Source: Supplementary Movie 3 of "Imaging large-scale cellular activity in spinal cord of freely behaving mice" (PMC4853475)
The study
The authors develop one-photon (miniaturized) and two-photon fluorescence imaging of the mouse spinal cord, and use it to record calcium activity in dorsal horn neurons and astrocytes at rest, during locomotion and during skin stimulation, with and without anaesthesia.

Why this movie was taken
It is an example recording of dorsal horn astrocytes in an awake mouse, held at the spine and head but free to run on a spherical treadmill. Astrocytes of a wild-type mouse express the calcium sensor GCaMP6f (AAV5-GfaABC1D-GCaMP6f; brighter when calcium rises), imaged by two-photon microscopy through a lumbar window. A pinch is applied to the base of the tail during the recording; its time and pressure are not given in the caption or visible labels. Left: relative fluorescence change (dF/F), in grey. Right: the same dF/F in red over the average image in white. The printed clock runs from 0 to 66 s. Scale bars 100 µm.

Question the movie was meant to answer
What calcium activity do dorsal horn astrocytes show over time, with and without a tail pinch, and where in the field does it occur?

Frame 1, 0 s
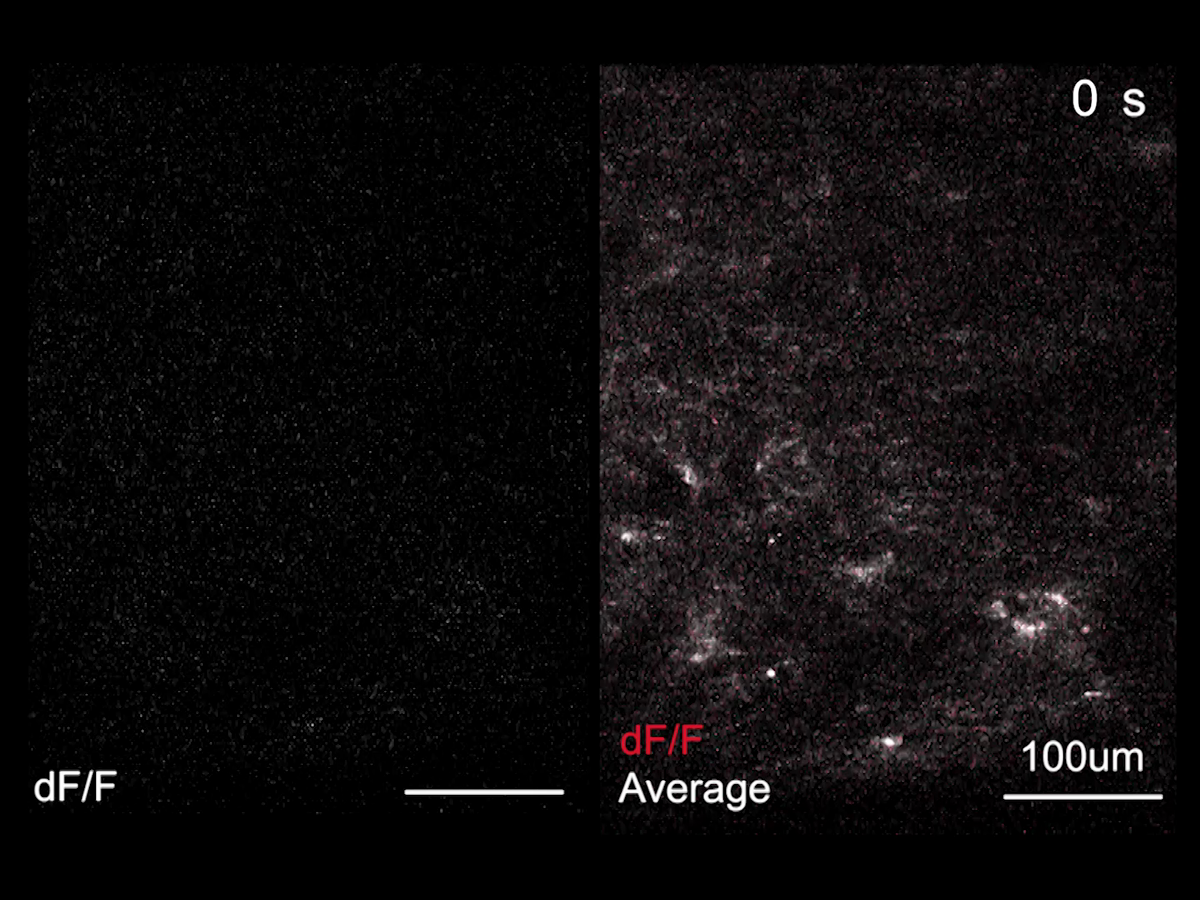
Dorsal horn astrocytes tile the spinal grey matter, and their fine processes wrap the synapses where touch and pain fibres meet local neurons, while endfeet contact blood vessels. They clear glutamate and potassium but fire no action potentials of their own; in other work, they respond to transmitters mainly through Gq-coupled receptors and IP3-driven release of calcium from the endoplasmic reticulum, over seconds. Noradrenaline from descending brainstem fibres can engage many at once, whereas local synaptic activity tends to produce small signals confined to single cells or processes. GCaMP6f reports cytosolic calcium, and the tail pinch asks whether a strong noxious input, with the arousal and running it may provoke, recruits astrocytes singly or as a network.

At this moment the astrocytes are quiet: dF/F shows only scattered pixel-sized speckle, with no soma, process or patch standing out as active. The average image shows where sensor is readily detected, in a few bright cell bodies and short processes, including a ring-like cluster, set in faint neuropil that probably consists of fine astrocyte branches. That brightness reflects expression, resting calcium and focal depth together, so it does not mark activity. Dim regions may still hold responsive astrocytes.

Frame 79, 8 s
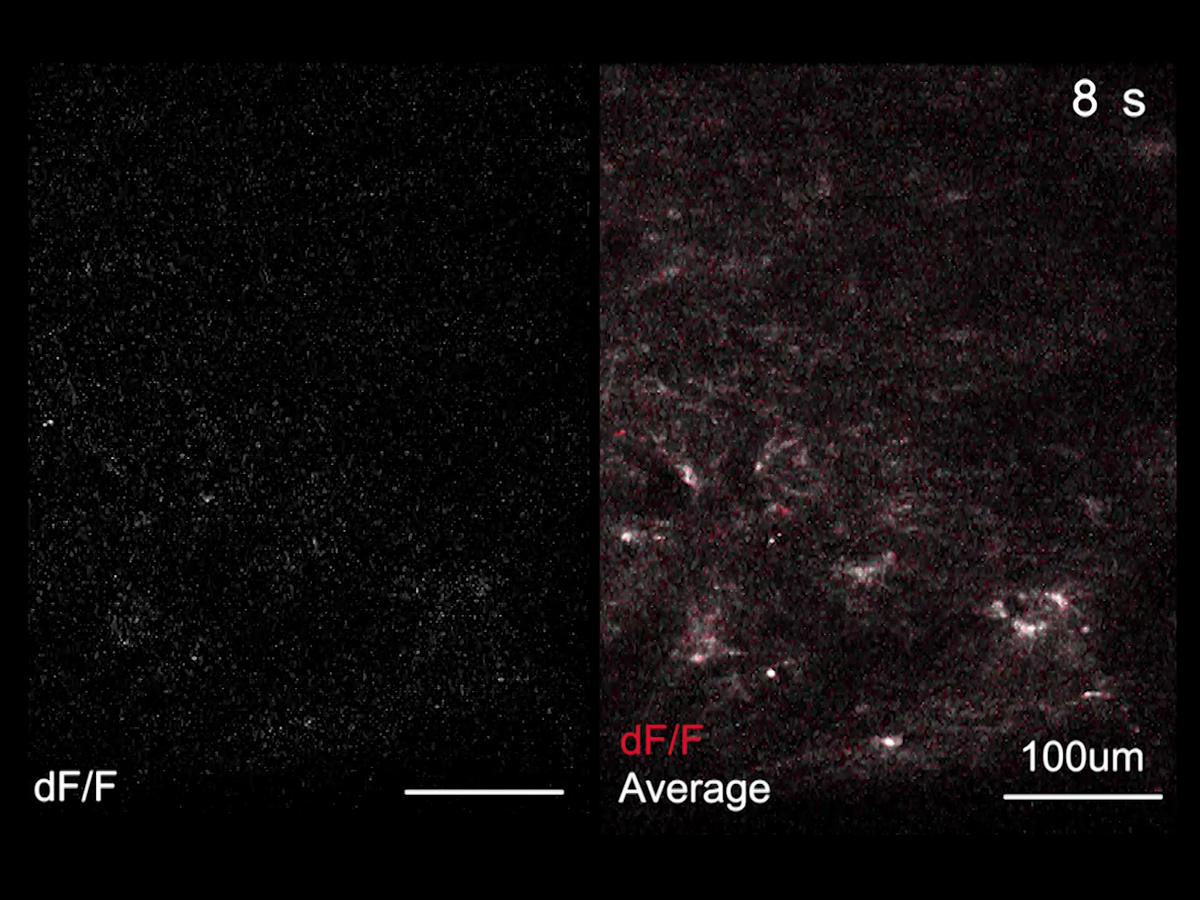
The astrocytes stay close to rest, with no soma or group of cells lighting up, so neither a strong local input nor a field-wide neuromodulatory signal has visibly engaged them. The most that emerges is a few isolated dF/F spots, each under about 10 µm across. One appears near 3 s in faintly labelled neuropil and is gone by about 4 s. By 8 s two others stand out at separate sites, one of them just beside the tuft of fine processes, and neither has spread to a neighbouring cell body.

If real, these are probably calcium microdomains in fine branches. In other work, such signals arise from local store release, calcium entry through the plasma membrane or mitochondrial calcium efflux, and can occur without the soma joining in. They are so small and brief that noise or slight tissue movement in the awake animal could also explain them. Nothing here marks a pinch response.

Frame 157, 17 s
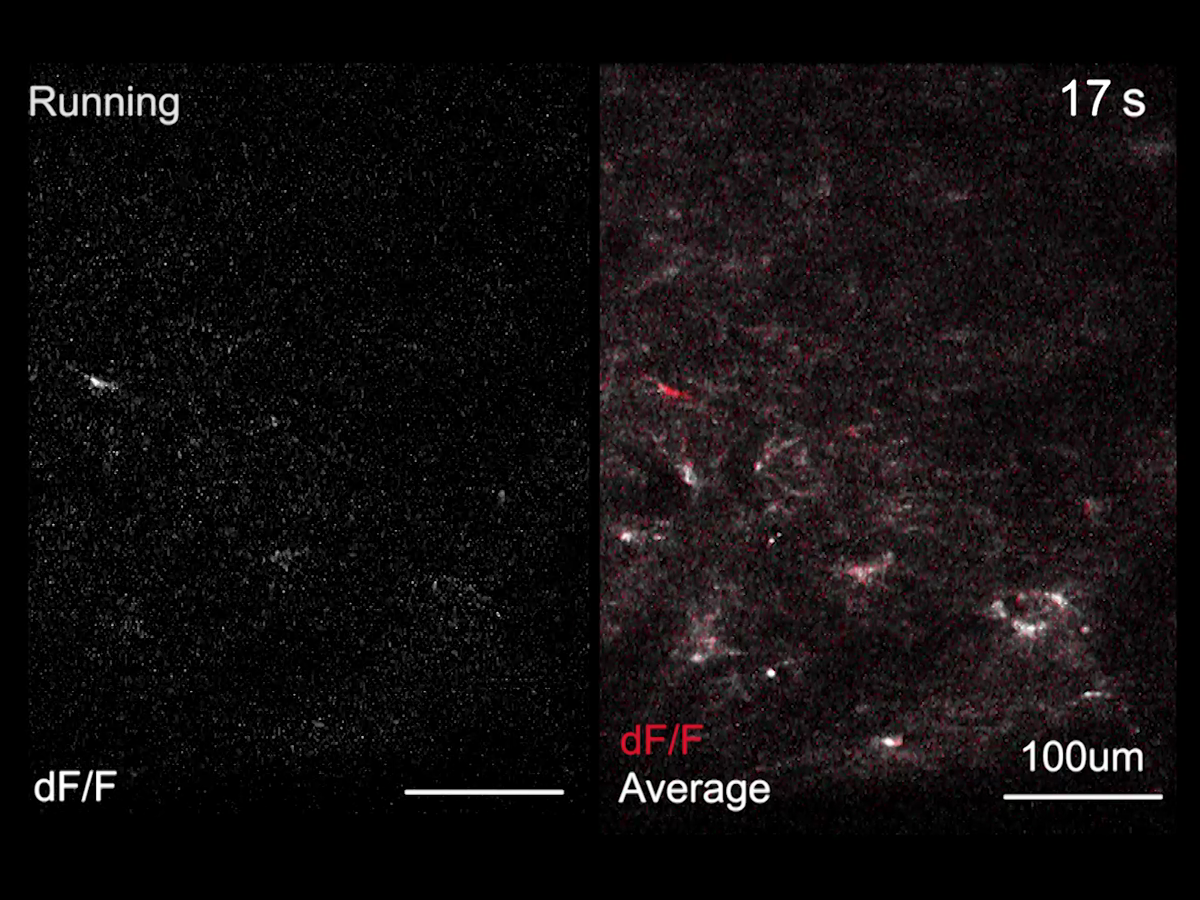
One astrocyte branch raises calcium while the mouse runs, and the field as a whole stays quiet. With running labelled from about 14 s, a streak about 20 µm long brightens from 15 s along a faint process in the average image, peaks between 16 and 17 s and is still visible at 17 s. Its size and duration of about two seconds suggest a calcium rise in one branch or a small soma, probably from store release. Locomotion may drive it through local synaptic activity or early noradrenaline, but one bout cannot separate this from spontaneous activity.

The scattered patches that come first are harder to credit as calcium. Between 12 and 15 s faint patches appear at several sites, including one far from the rest and others near the tuft, while the resting signal in the bright bodies across the field drops together to less than half, then recovers by 17 s. A shared loss of that kind fits the cord moving as the mouse starts to run, which takes bright bodies out of focus and brings other structures in. The weak signal in the central cell at 17 s is this return to its resting level. The ring-like cluster shows no clear rise, and no pinch is marked.

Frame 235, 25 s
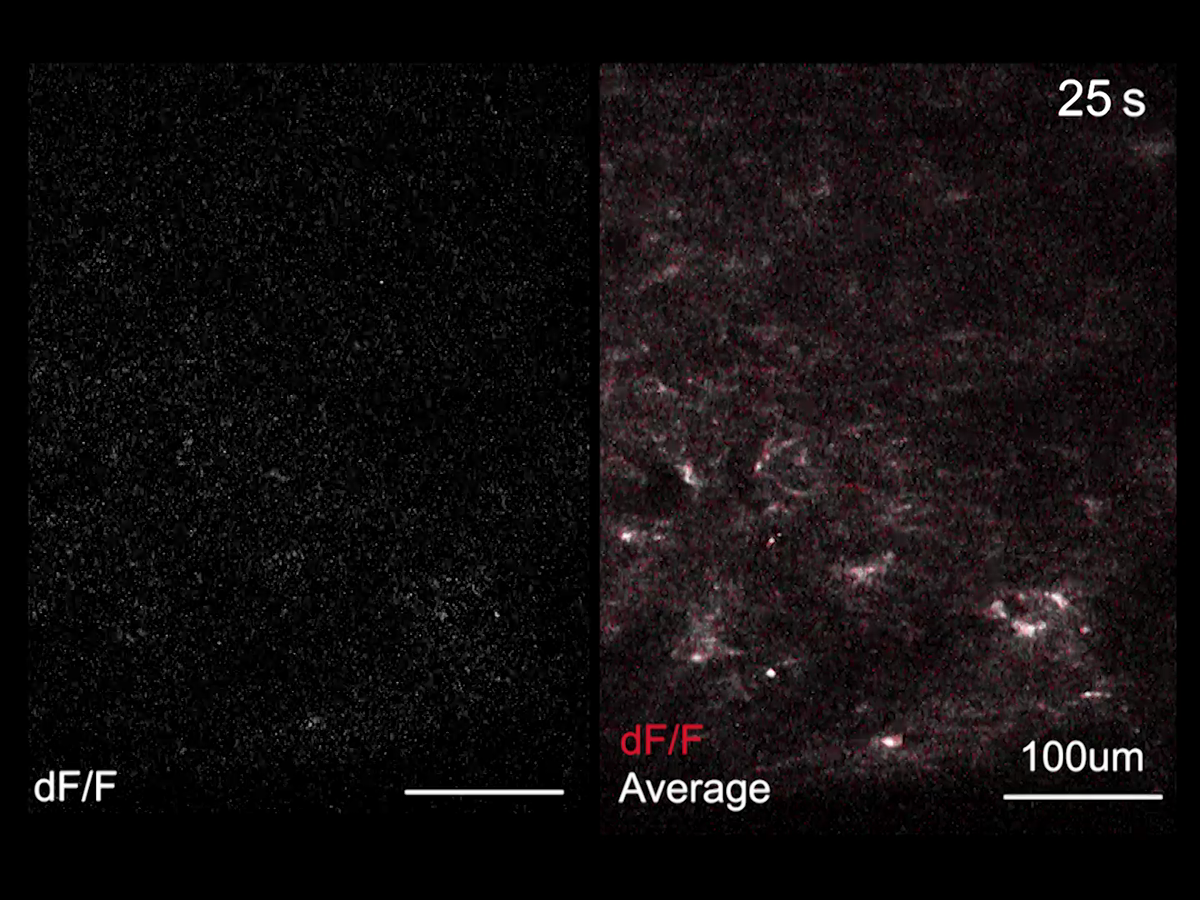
The astrocytes return to near rest, and the running bout ends without recruiting them as a network: active signal never covers more than about 0.4% of the field during it. The streak-like rise has gone by 18 s, while running is still labelled, so it was brief and confined to one branch or small soma. The bright bodies hold their resting level as it fades, so SERCA pumps refilling the endoplasmic reticulum and plasma-membrane extrusion explain its end better than a loss of focus. The running label fades at about 20 s.

One small, faint cell above the ring-like cluster brightens at 22-24 s. It is the distant site that brightened at 13-14 s, and both times the bright bodies across the field dimmed to about half. It is therefore probably a structure carried into focus when the cord moves, even without a running label, rather than an active cell.

In other work, locomotion raises astrocyte calcium widely in somatosensory cortex (PMC10278990), but running alone does not evoke concerted astrocyte excitation in the superficial dorsal horn (PMC10030868). The quiet field during this bout fits the second pattern.

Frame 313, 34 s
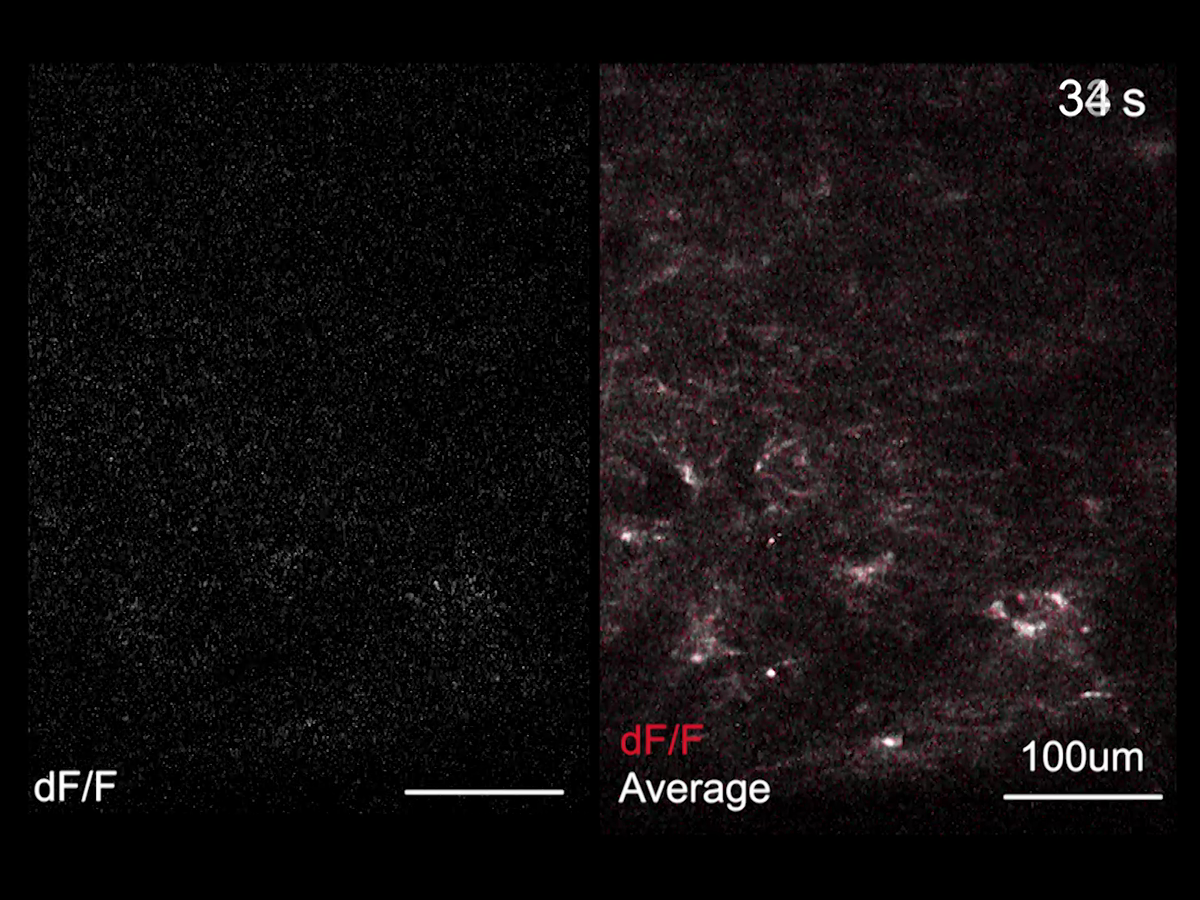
The astrocytes stay mostly at rest, but two separate sites raise calcium in quick succession with no running or pinch labelled. From about 31 s a patch about 20 µm long brightens along the edge of the tuft of fine processes and peaks before 32 s. A smaller one, roughly 60 µm away near the neighbouring bright cell, follows about 0.7 s later, as the first is fading. Each lasts one to two seconds, both are gone by 34 s, and nothing rises in the tissue between them.

The larger patch follows the labelled process, so it is probably store release confined to one branch. The bright bodies across the field keep their resting signal throughout, so a movement of the cord is an unlikely cause. The short delay between the sites could mean shared synaptic input acting at different speeds, or chance. A weaker patch beside the tuft at 29 s hints at other local activity there.

The central cell shows a faint, compact spot at one end at 28 s, barely above its baseline. The ring-like cluster keeps its faint grain, without a cell-wide rise.

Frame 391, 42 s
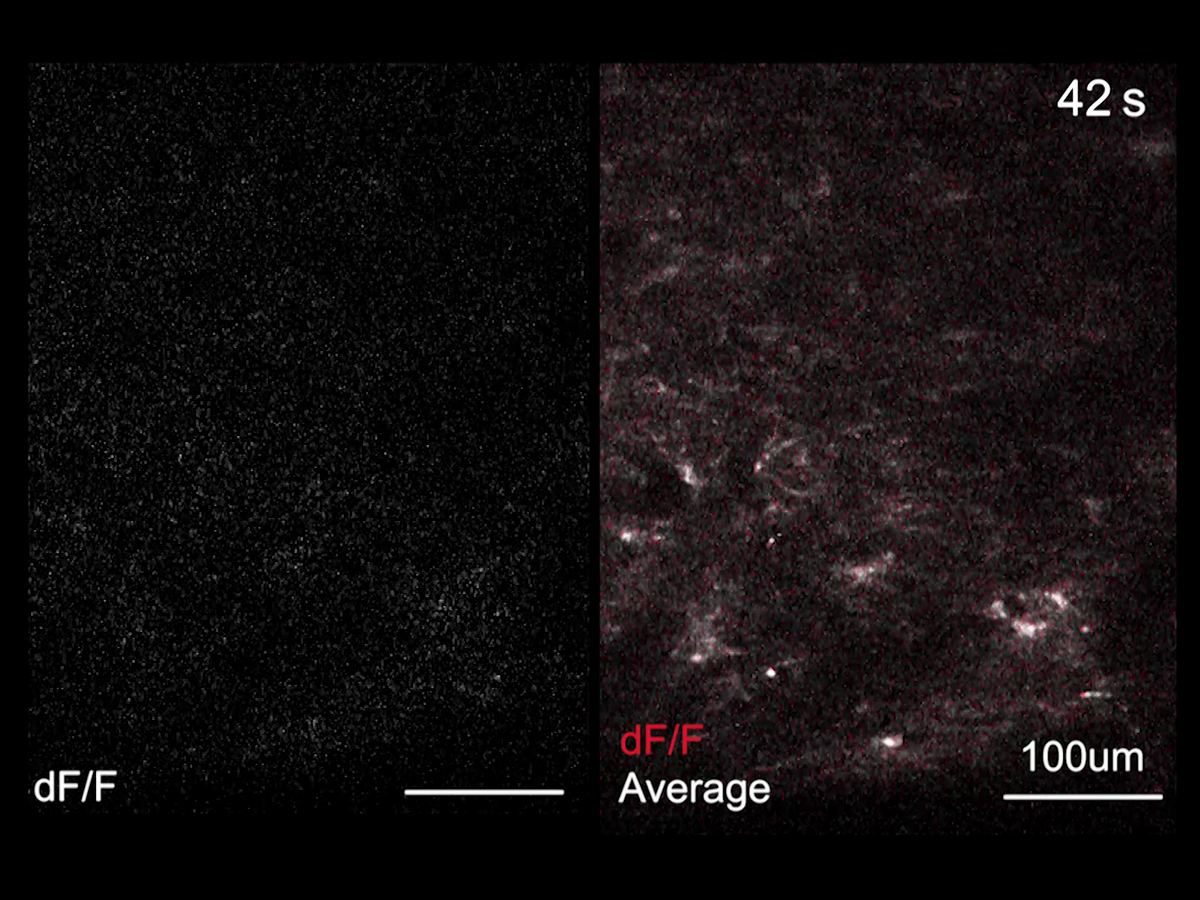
The astrocytes remain close to rest, with no running or pinch labelled, and the clearest event is a repeat. At 39 s a spot under 10 µm across brightens on the same short process above the tuft that carried the streak during the run at 15-17 s. It lasts about a second, and no neighbouring cell or process joins it. The bright bodies keep their resting signal, so movement of the cord is unlikely and this is probably a calcium microdomain. Local store release or calcium entry could feed it, too small or too quickly cleared to start a wave. Because the site is now active without locomotion, running was not needed to trigger it, and the earlier streak may also have been spontaneous. A still smaller spot at 40 s, at or beside a compact bright body, is harder to separate from noise.

The ring-like cluster, central cell and other bright cells carry slightly stronger grain together at about 33-35 s, weaker by 36 s. Signal noise or a slight focus shift explains this better than a shared calcium rise. By 42 s no astrocyte stands out, so activity so far remains sparse and local.

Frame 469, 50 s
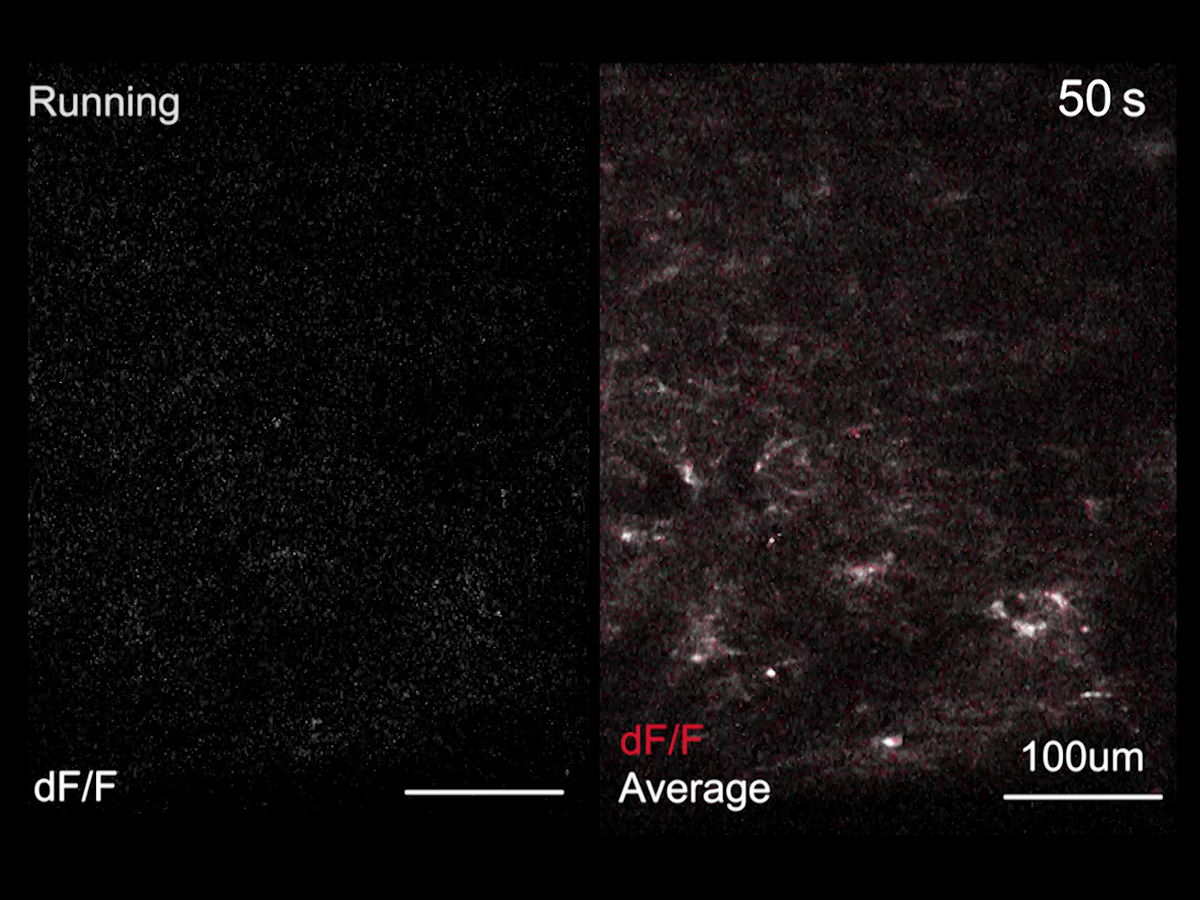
Several astrocyte branches raise calcium almost together just before the mouse is labelled as running, the most coordinated activity so far, though still a handful of separate sites. At 48-49 s two patches about 20 µm apart brighten along processes just above the tuft, and a small spot appears on the other side of it; each lasts about one to two seconds and all have faded or are weak at 50 s. They are probably store release in single branches. The central cell adds at most a faint streak at one edge, with no rise across its body.

At 47 s, a second or so earlier, a spot about 10 µm across brightens at the lower edge of the ring-like cluster and is gone by 48 s. The bright bodies dim to about 70% of rest at that moment, so a movement of the cord may have brought this spot into view. They are nearly back at rest when the patches near the tuft appear, which makes those easier to accept as calcium.

Arousal or sensory input before locomotion may drive this cluster of events, but chance remains possible. No pinch is marked, so one cannot be credited or excluded.

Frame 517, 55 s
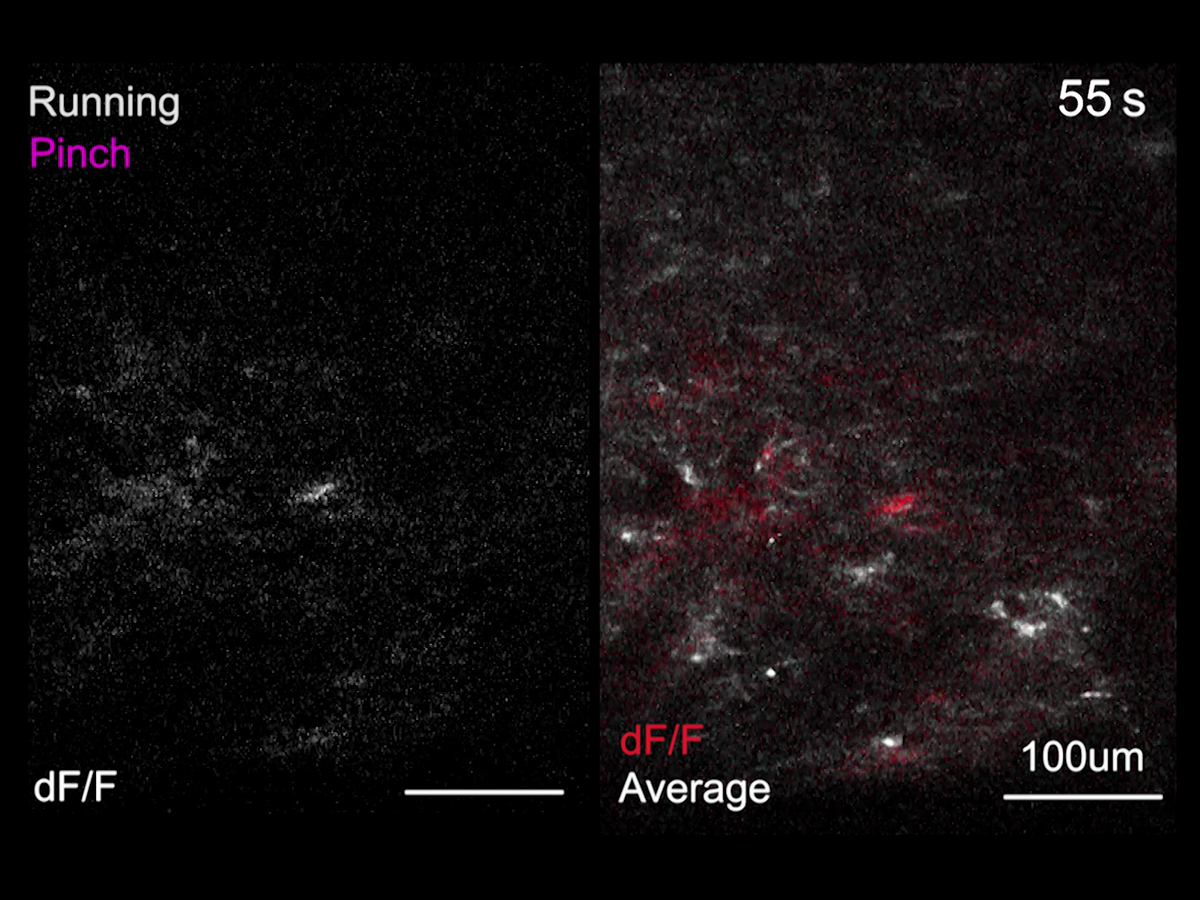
The astrocytes now switch from isolated events to a regional calcium rise, about 3 s after the pinch label appears at 52 s and with the mouse running since 50 s. By 55 s dF/F climbs through neuropil below the neighbouring bright cell and around the tuft, in diffuse patches spanning over 100 µm. A streak about 20 µm long, faint at 54 s, is now the strongest signal.

The delay suits Gq-driven store release. In other work, tail pinch without running raises dorsal horn astrocyte calcium after about 3.3 s, while pain-processing Tac1 neurons respond in about half a second (PMC10030868), and chemical pain recruits dorsal horn astrocytes largely through descending noradrenaline (PMC8108464). Because running began first, delayed locomotor arousal cannot be excluded.

From 53 s the bright bodies, including the ring-like cluster and central cell, fall to about a quarter of their resting signal. The cord has probably moved, so their silence says little. The neuropil did not brighten in the similar displacement at 13-15 s, which supports real calcium here. Sites that flicker at 53-54 s, by a lower bright body and above the ring-like cluster, also brightened in earlier displacements and are probably focus changes. The branch active at 16 and 39 s brightened again at 51-52 s, starting just before the pinch label.

